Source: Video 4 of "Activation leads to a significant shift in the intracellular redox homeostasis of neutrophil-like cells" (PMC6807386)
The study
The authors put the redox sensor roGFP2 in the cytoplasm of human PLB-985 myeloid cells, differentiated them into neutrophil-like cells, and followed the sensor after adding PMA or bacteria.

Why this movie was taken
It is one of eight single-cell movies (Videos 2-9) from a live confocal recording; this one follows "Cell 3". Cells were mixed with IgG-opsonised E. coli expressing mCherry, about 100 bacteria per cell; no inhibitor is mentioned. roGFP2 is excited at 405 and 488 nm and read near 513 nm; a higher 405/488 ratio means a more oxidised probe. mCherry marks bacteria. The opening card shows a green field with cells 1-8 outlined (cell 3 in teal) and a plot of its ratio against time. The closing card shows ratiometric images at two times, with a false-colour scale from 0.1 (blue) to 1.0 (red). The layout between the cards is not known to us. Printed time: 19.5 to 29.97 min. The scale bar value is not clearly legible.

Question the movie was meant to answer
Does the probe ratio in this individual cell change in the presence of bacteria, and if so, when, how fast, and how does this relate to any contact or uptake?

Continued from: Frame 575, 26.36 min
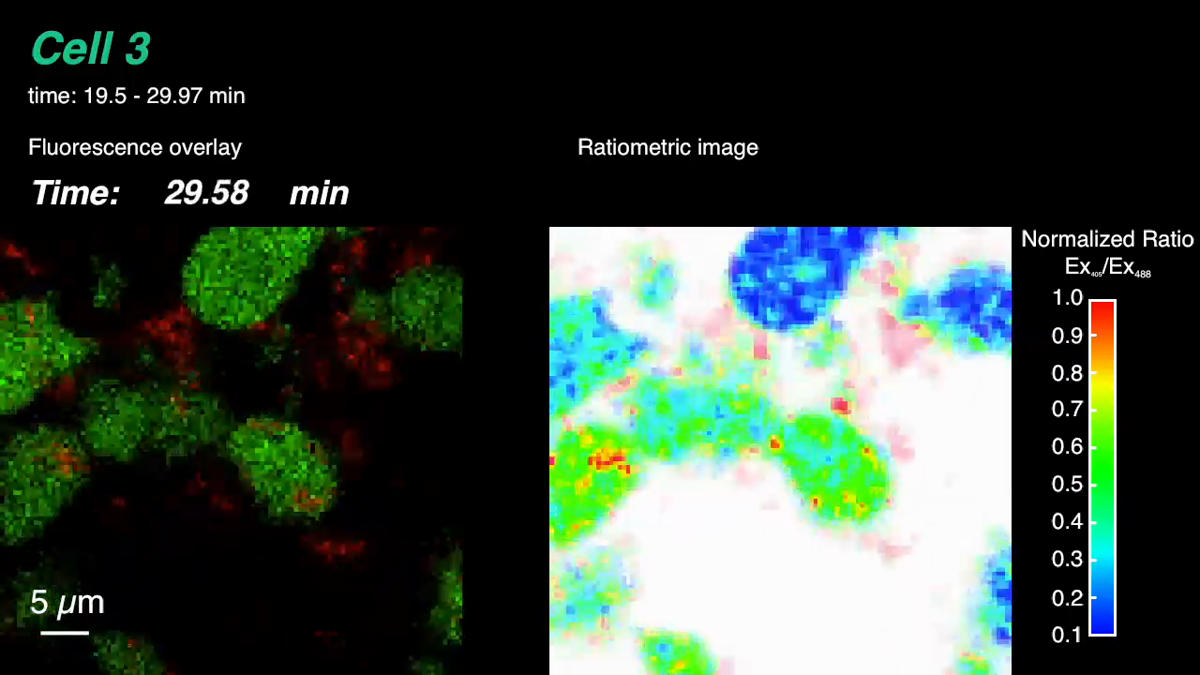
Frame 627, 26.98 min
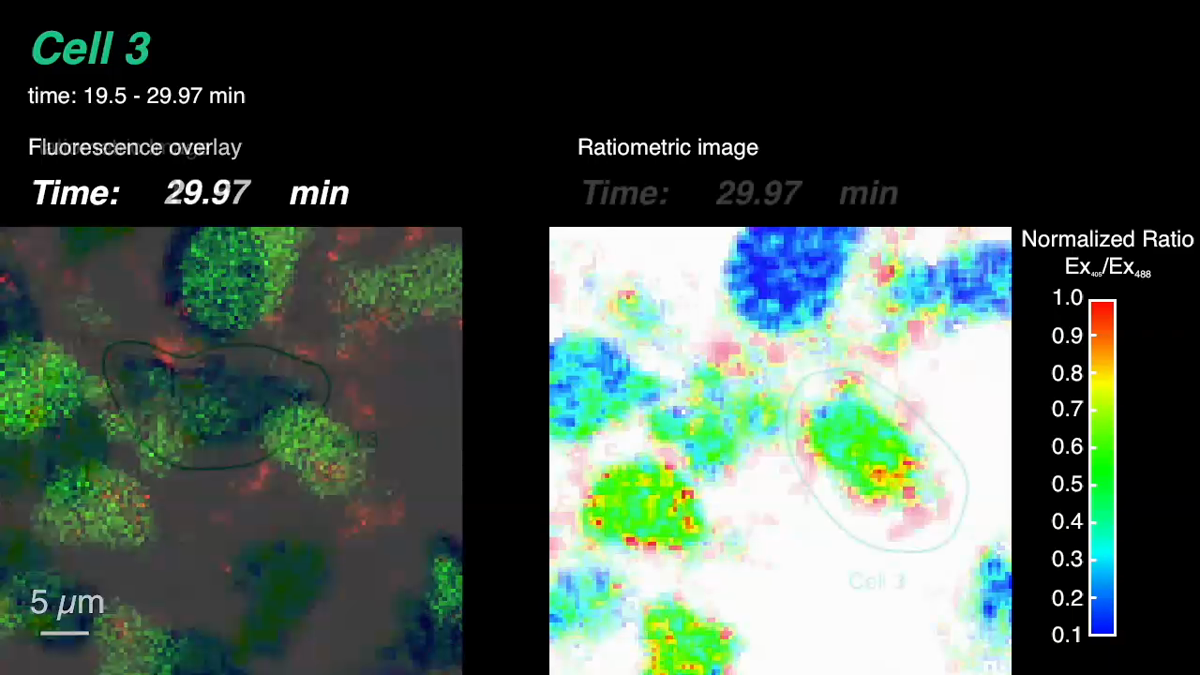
Cell 3's cytosol remains oxidised to the end of the recording, about 0.5 across most of its body. The last 23 seconds (29.58 to 29.97 min) show no clear further bulk rise. The rate seen so far predicts only about 0.02–0.03 in that time, too little to see above the scatter here, so this is not evidence of a plateau. The closing outline now settling on this oval cell supports having followed the right one.

An mCherry cluster stays in the cell's distal end as the cell shifts and changes outline, which favours firmly attached or engulfed bacteria over ones drifting past, though no sealed phagosome is resolved. Pixels there reach about 0.7–0.9. Local oxidant from NOX2 is possible, but bacterial signal could produce the same patch.

The dim neighbour beside cell 3 reads slightly lower, about 0.4–0.48, and the round cell above stays near 0.19. Oxidation thus differs between cells, probably reflecting each cell's own balance of oxidant production and glutathione reduction.

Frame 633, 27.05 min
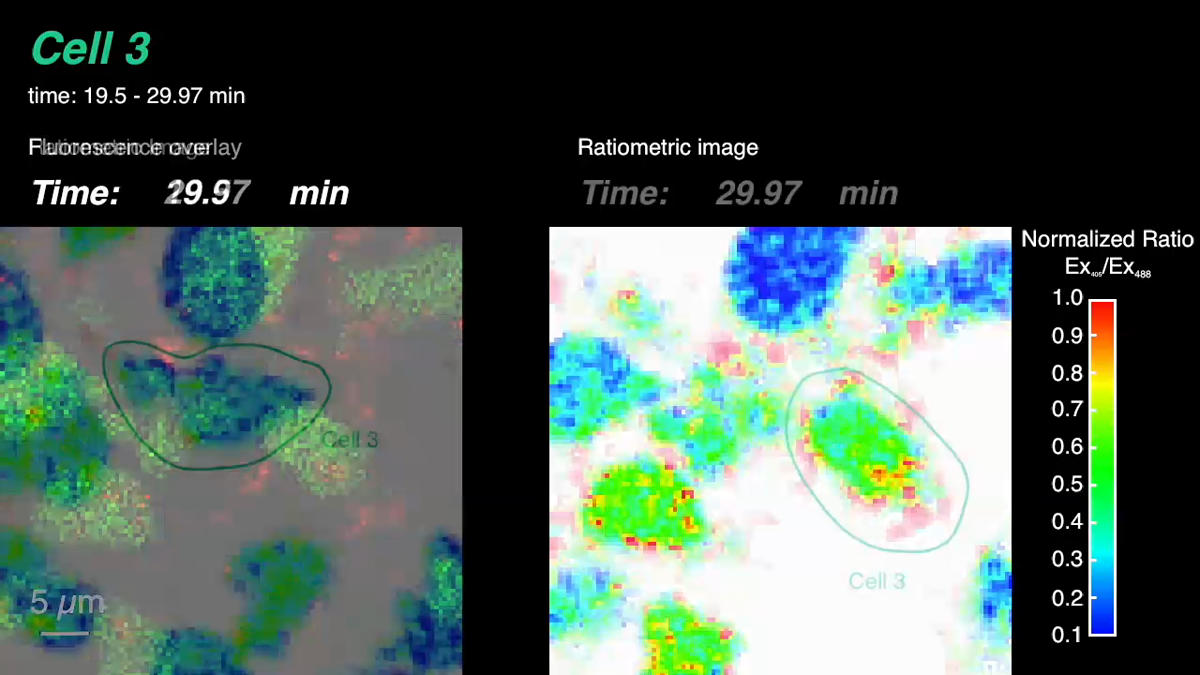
Cell 3 does not change further here, because no biological time passes: the closing card is fading in over the last recorded image. The card's label now names the oval cell at 29.97 min as cell 3, settling its identity as the authors assigned it. In the emerging start image, the outlined body and lobe read near the pre-rise level of about 0.3, while the end image reads about 0.5, so this cell's cytosolic roGFP2 has clearly shifted toward its disulfide form. The fading overlay still distorts the start values.

The start outline encloses the lobe with the body, which fits the view that it belonged to cell 3. The cell also ends roughly three-quarters of a body length from where it began, so it remained motile while oxidising.

The round cell above is low at both times. Oxidation was therefore not uniform, probably because cells differ in bacterial load, NOX2 activity or glutathione-reducing capacity.

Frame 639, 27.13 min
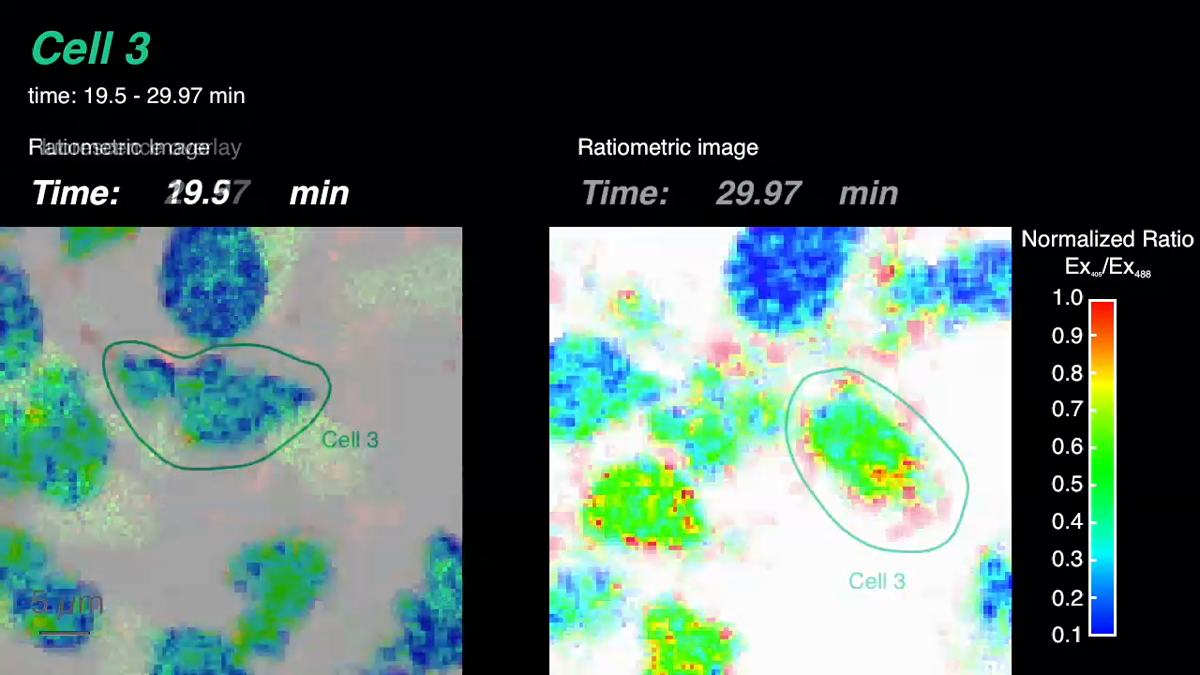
Cell 3 does not change here, because no biological time passes: the closing card is still fading in, and its start and end images show the same cell at 19.5 and 29.97 min. With less of the overlay in the way, body and lobe at the start read mostly about 0.2–0.4, against about 0.5 at the end. The shift involves the bulk of the cytosol, so oxidant production has probably outpaced glutathione-dependent reduction across the cell, not only beside bacteria.

The last fluorescence overlay, still faintly visible, places the final mCherry-bearing cell just beyond the starting cell's edge. The round neighbour shifts far less, about 3 µm, so most of this movement is probably cell 3's own. That neighbour stays low in both images, while another cell below already reads about 0.4–0.45 at the start, supporting genuine differences in redox state between cells by 19.5 min.

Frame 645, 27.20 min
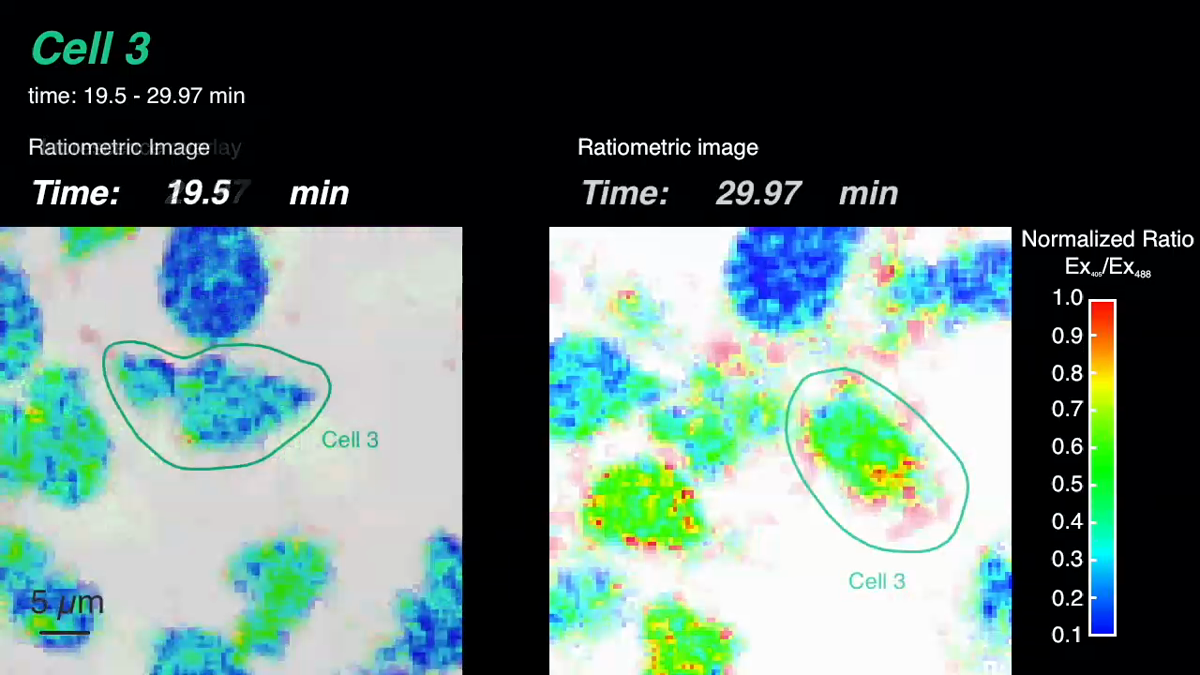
Cell 3 does not change here, because the closing card is still settling over two fixed time points. With the overlay nearly gone, its pre-rise cytosol reads mostly 0.2–0.4 in both body and lobe, apart from a tiny high spot at the lower margin. The end state, about 0.5, is therefore a real shift of the whole roGFP2 pool toward its disulfide form.

The scale bar, now readable as 5 µm, puts cell 3's net movement at roughly 10 µm in 10.5 min, or nearer 11–12 µm if the early lobe is counted, against about 3 µm for the round neighbour. Its track turned back on itself, and between about 23 and 27 min alone its centre shifted some 20 µm relative to that neighbour. Neutrophil-like cells in channels reach several micrometres per minute (PMC7804120), so cell 3 was probably crawling normally but without a steady direction.

More off-cell patches, probably bacteria, surround cell 3 at the end than at the start. That fits a growing bacterial load feeding NOX2 activity, but proves neither uptake nor cause.

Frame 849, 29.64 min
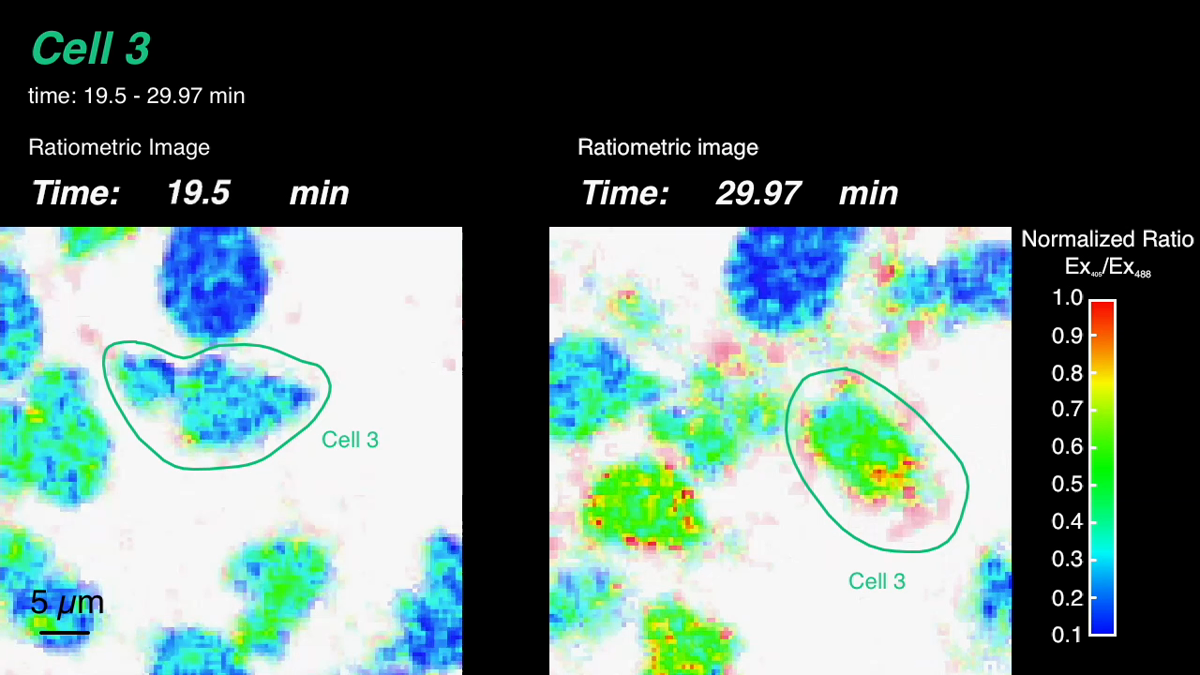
Cell 3 does not change further, because the closing card now simply holds its two fixed time points. With the fade gone, they confirm that its cytosol moved from about 0.3 in body and lobe to a more oxidised state of about 0.5, while the round neighbour stayed near 0.2.

The final state is less even than I implied: the end nearer the neighbours reads about 0.49 and the distal, bacteria-bearing end about 0.62, with patches of 0.7–0.9. Oxidant entering near bacteria could create that gradient, but bacterial signal could too, because pixels beside mCherry already read slightly high before the rise. The mid-range ratio also suggests partial oxidation, with glutathione-dependent reduction probably still opposing it.

Overall, cell 3 oxidised from about 27 min, at roughly 0.08 per min in the ratio images (0.054 in the plotted fit). Bacteria lay over it long before, and its distal end met a fresh cluster as the rise began. That order allows phagosomal NOX2 activation, but uptake was never resolved and this movie does not test the oxidant source.

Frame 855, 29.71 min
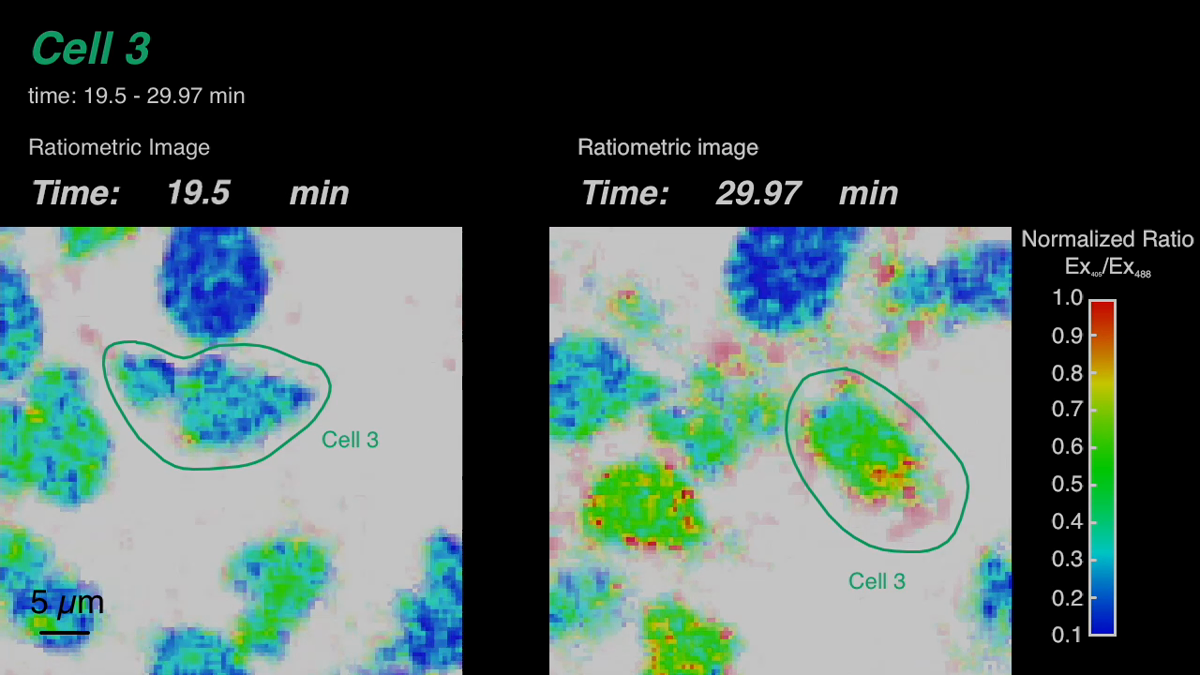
Cell 3 does not change here. The closing card is only fading out, and the ratio scale dims along with the images, so the darker tones are not a redox shift. The comparison still stands: the roGFP2 pool in this cell was clearly more oxidised at 29.97 min than at 19.5 min, while the round neighbour stayed low.

No single delay between bacterial contact and oxidation can be given. mCherry specks touched or overlapped this cell from the start, focus shifts hid and revealed them, and a new cluster met its distal end just as the rise began at about 27 min. The contact or uptake that mattered could be any of these. If it was an early one, slow phagosome closure, NOX2 assembly or gradual exhaustion of glutathione-reducing capacity could each account for the delay, and these frames cannot separate them.

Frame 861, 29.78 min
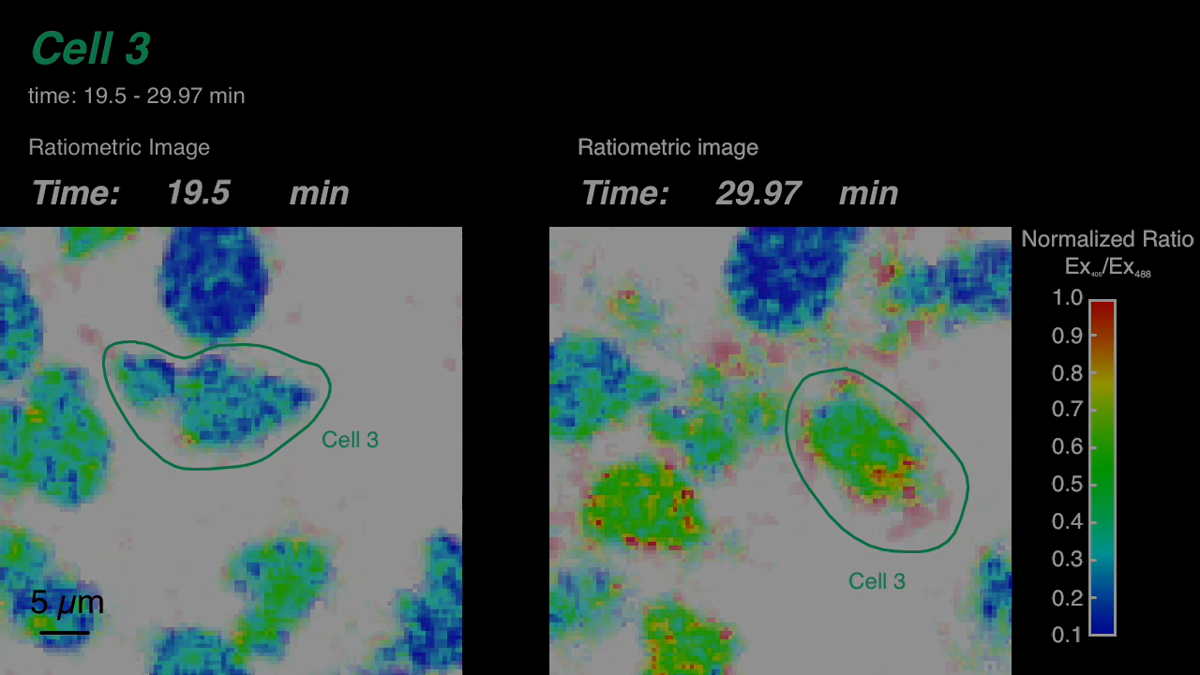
Cell 3 does not change here: the same two fixed time points are still fading out, so its cytosolic roGFP2 remains shown as less oxidised at 19.5 min and more oxidised at 29.97 min.

The round neighbour adds a useful limit to the interpretation. By the end, probable bacteria lie along its lower margin too, yet its cytosol still reads about 0.2. Bacteria close by are therefore not enough to oxidise a cell within this window, which weakens my earlier suggestion that a growing bacterial load around cell 3 by itself explains its rise. Productive receptor engagement, phagosome closure, NOX2 expression after differentiation or glutathione-reducing capacity probably differ between these cells. A single optical slice cannot show which bacteria are bound or internalised, so these possibilities stay open.

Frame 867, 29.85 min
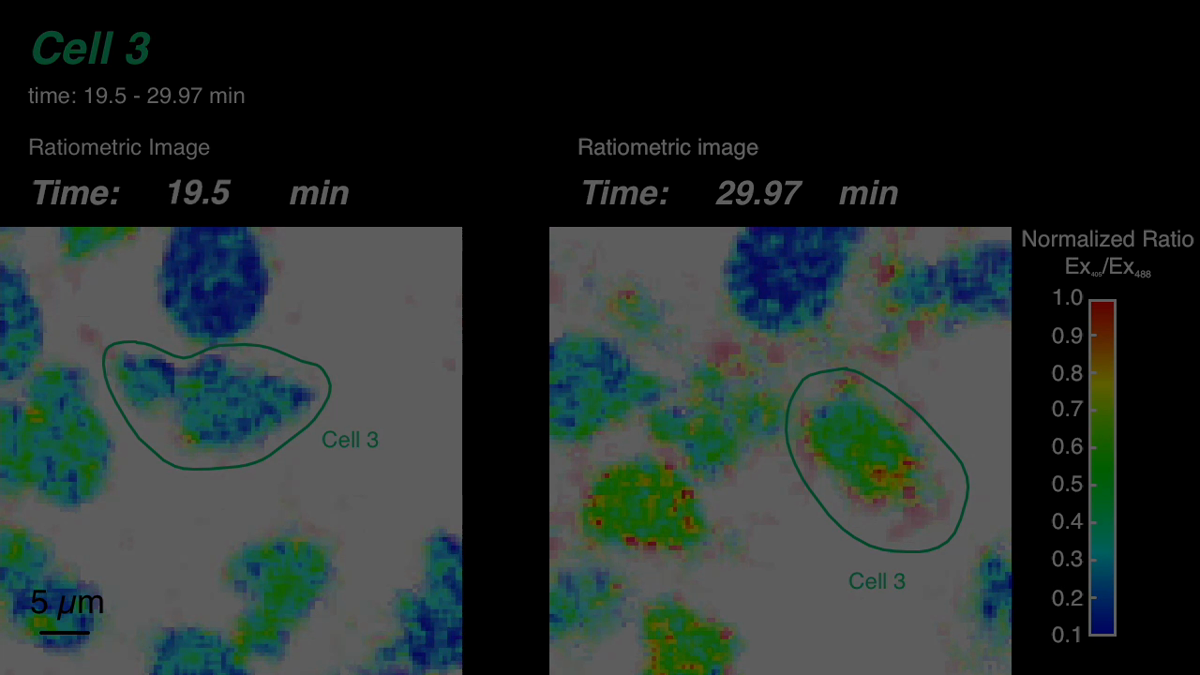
Cell 3 does not change here. Its two fixed time points, less oxidised at 19.5 min and more oxidised at 29.97 min, are only fading further.

The end image holds one more clue, in the elongated neighbour beyond the round cell. Most of its body reads about 0.23–0.26, but the end among probable bacteria rises to about 0.35, with higher specks. Soluble roGFP2 generally diffuses across a cell this size within seconds, so a lasting oxidised patch in one continuous cytosol would be hard to maintain. Bacterial signal, or a thin overlapping process with little probe, is the likelier cause.

The same reasoning weakens my earlier suggestion that oxidant entering near bacteria created cell 3's distal 0.7–0.9 patches. Its body-wide rise is the firmer evidence of cytosolic oxidation, and probably reflects oxidant production outrunning glutathione-dependent reduction, though the source remains untested here.

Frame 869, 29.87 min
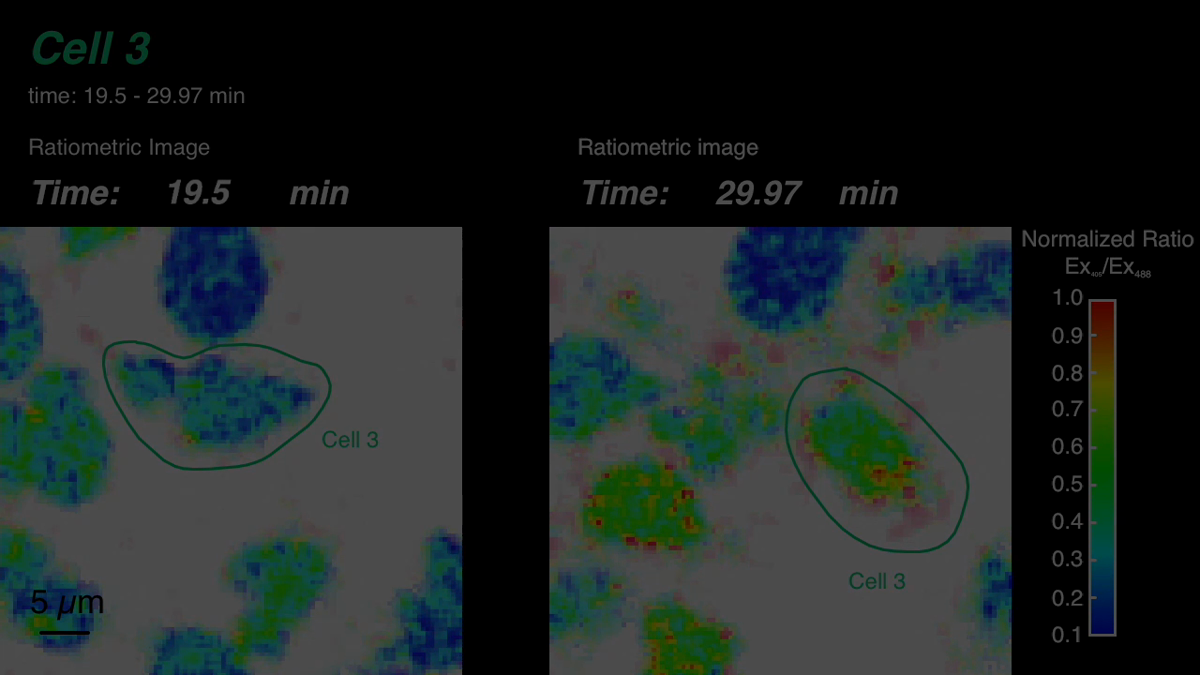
Cell 3 does not change here, because its two fixed time points are only dimming further. The cytosol's shift toward a more oxidised state between 19.5 and 29.97 min still stands, and there is no new evidence on uptake or oxidant source.

These endpoints also hide most of the cell's travel. They lie about 10 µm apart, or about 8 µm relative to the round neighbour, only about 1 µm per min, although the cell wandered back and forth several times that distance in between. Low net movement therefore reflects a lack of steady direction, as expected with bacteria scattered on all sides, rather than a stalled cell. The two endpoints cannot tell whether oxidation altered its movement.

